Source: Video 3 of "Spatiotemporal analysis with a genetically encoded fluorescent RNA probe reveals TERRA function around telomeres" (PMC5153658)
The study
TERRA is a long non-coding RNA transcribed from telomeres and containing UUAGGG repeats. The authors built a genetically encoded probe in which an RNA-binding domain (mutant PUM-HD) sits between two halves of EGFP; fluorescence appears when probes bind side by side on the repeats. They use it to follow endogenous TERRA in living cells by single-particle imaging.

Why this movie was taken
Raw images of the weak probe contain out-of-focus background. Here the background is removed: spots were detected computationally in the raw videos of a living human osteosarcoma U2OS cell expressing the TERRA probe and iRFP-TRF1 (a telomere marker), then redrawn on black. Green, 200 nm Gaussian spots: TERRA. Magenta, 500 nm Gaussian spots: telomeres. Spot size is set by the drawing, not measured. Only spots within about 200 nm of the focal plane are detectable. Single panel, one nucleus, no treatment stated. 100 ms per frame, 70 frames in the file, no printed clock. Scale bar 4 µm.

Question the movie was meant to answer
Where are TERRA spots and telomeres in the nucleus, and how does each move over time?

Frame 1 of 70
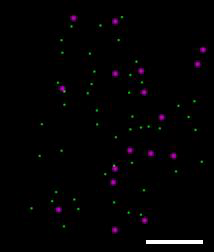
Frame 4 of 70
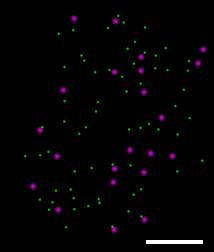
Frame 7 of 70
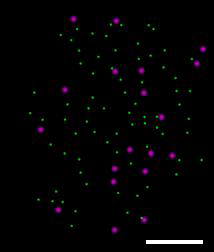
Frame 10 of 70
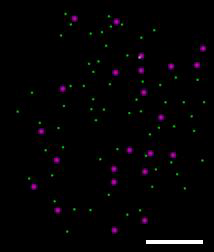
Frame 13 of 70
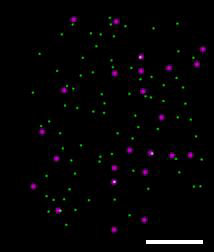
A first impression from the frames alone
A TERRA particle at one off-telomere spot for nearly the whole movie. Seen: almost every displayed frame from 1 to 70 has a TERRA spot at this place, wandering only about 0.1-0.2 µm; of the frames shown, 44 and 46 are the clear exceptions. That is longer than the left-edge and upper-centre contacts, and the notes missed it because they judged dwell by closeness to telomeres. Inference: the RNA is held in place, or the site is refilled at once. Possible anchors are subtelomeric or internal telomere-like repeats, its own transcription site, a nuclear body, or a telomere out of focus. Known: TERRA is reported at non-telomeric sites. If real, the most stable TERRA here may not be on a detected telomere. A fixed background feature must be excluded first.

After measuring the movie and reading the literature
A telomere RNA spot parked beside a telomere
In one living cell, a spot of telomere RNA stays within a few tenths of a micrometre of one place near, but not on, a telomere for roughly seven seconds, and the source paper already maps this place as one of its strongest off-telomere foci.

TERRA is the RNA made from telomeres. The first reader saw a TERRA spot stay at one place beside a telomere for nearly the whole movie. That is correct for one site in one cell; no second cell is available. What holds it there was not tested and cannot be from these files.

In the redrawn movie a spot lies within 4 px of the place in 63 of 70 frames. At a 3-px radius occupancy is 59, against at most 21 in 200 randomised maps. 

The raw movie settles the worry about fixed background. It starts 10 frames later than the redrawn one. A compact spot is fitted in 62 of raw frames 1-63, wanders a few pixels, and is lost within about two frames, just after the redrawn movie ends. The gap in frames 43-46 is a detection error: the raw spot is there, beside a bright passing patch.

Its motion is slow: 50 of 50 raw windows fall below the authors' limit for stationary molecules, and successive positions are correlated, not random refilling of the area. One check counted against my first argument: the slope criterion alone is passed by 76% of random simulations, so I rely on the stricter one, passed by 0.4%. The spot moves more than all seven telomeres measured, which speaks against rigid attachment. TRF1 contrast is 1.1 there against 13-21 for dim telomeres, though the background varies by 8.7. It is about twice as bright as the median spot and outlasts the paper's example of a single EGFP bleaching at 1.8 s, so several RNAs or refilling are possible.

The place is not new. Fig. 2b integrates this cell and shows a top-of-scale focus there. The text defines such foci and finds stationary TERRA enriched 0.75-2 µm from telomeres; Supplementary Fig. 6c puts most peaks at 1 µm. This site, at 0.80 or 0.91 µm depending on which of two inconsistent scale bars is used, is one example. The nearest other paper opened, PMC8841788, tracks slow non-telomeric TERRA foci in the same cell line.

What is left is small. Video 4 omits this site for 36 frames, while drawing its neighbour, then colours it mobile; Fig. 3b seems to do the same. Track linking to a neighbour is the likely cause, but inferred. Other foci do not show a general error, so I claim nothing about the paper's fractions.

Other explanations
1. Hot pixel, fixed background or drawing artefact: against, spot is in raw data, moves and vanishes. Under 2%. 
2. Chance visits in a crowded field: against, maximum 21 in 200 randomisations versus 59. Under 1%. Fast replacement by unrelated spots within the disc: against, through-origin test passed by 0.4% of simulated and 94% of observed windows; refilling at one small fixed spot is not excluded by this. 
3. Undetected telomere: against, TRF1 contrast 1.1 versus 13-21 for the 5 dim telomeres measured. But random positions vary with SD 8.7, so a very dim or TRF1-poor tract is not excluded. About 10%. 
4. Several RNAs, several EGFPs or refilling at one site, not one RNA: for, twofold brightness and lifetime longer than the 1.8 s example; amplitude stays at 82-109 in every 10-frame block while mean raw intensity halves (52.6 to 26.7). Against, loss within about 2 frames. About 45%; compatible with the best explanation. 
5. Probe on something other than TERRA: 71% of EGFP spots overlap TERRA FISH, so 29% do not; no control for this spot. About 20%.

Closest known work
PMC5153658 (source, opened): nearest. Same cell, same focus plotted; does not give its dwell and displays it as mobile. 
PMC8841788 (opened, passages; U2OS, dCas13b-SunTag): non-telomeric TERRA foci tracked at 0-1 and 10-100 s, average anomalous exponents 0.34-0.7, D 0.037 µm²/s at 0-1 s; same kind of slow off-telomere focus, different probe, longer tracking. 
PMC6152429 (opened, passages; AGS cells, MS2-tagged Tel15q TERRA): slow clusters, mean D 0.02 µm²/s, only transient telomere contacts; RNA from one telomere, other cell type. 
PMC11168465 (opened, passages): TERRA leaves its telomere of origin for nucleoplasm and long telomeres; no dwell at one off-telomere place in the passages read. 
PMC12720007 (not opened, search opening only): bioinformatic evidence for TERRA at non-telomeric repeats. 
Left as new: only this site's dwell time and its omission/colouring in Video 4.

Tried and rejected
Slope-based D as proof of being stationary: rejected, because random refilling passes it 76% of the time; through-origin D and step correlation used instead. 
Extending the colouring point to other foci: rejected. Of 10 high-occupancy places tested, my windows are mostly slow at several that Video 4 colours cyan, but one (94,107) is fast (17% of windows below cut-off through the origin) and others are mixed, so cyan is often reasonable; (150,26) is orange as expected. 
Matching Fig. 2e's green curve: peak bin agrees (1.00 µm) but my densities are severalfold higher and outer bins differ. 
Comparing movies before alignment gave false contradictions, removed by the 10-frame offset; the telomere layer fits best at 8 frames, so layers may differ by 2. 
Whether this is the most stable TERRA in the cell: not ranked, since redrawn telomeres leak into the green channel. Formal bleaching-step count: not attempted on compressed 8-bit video.

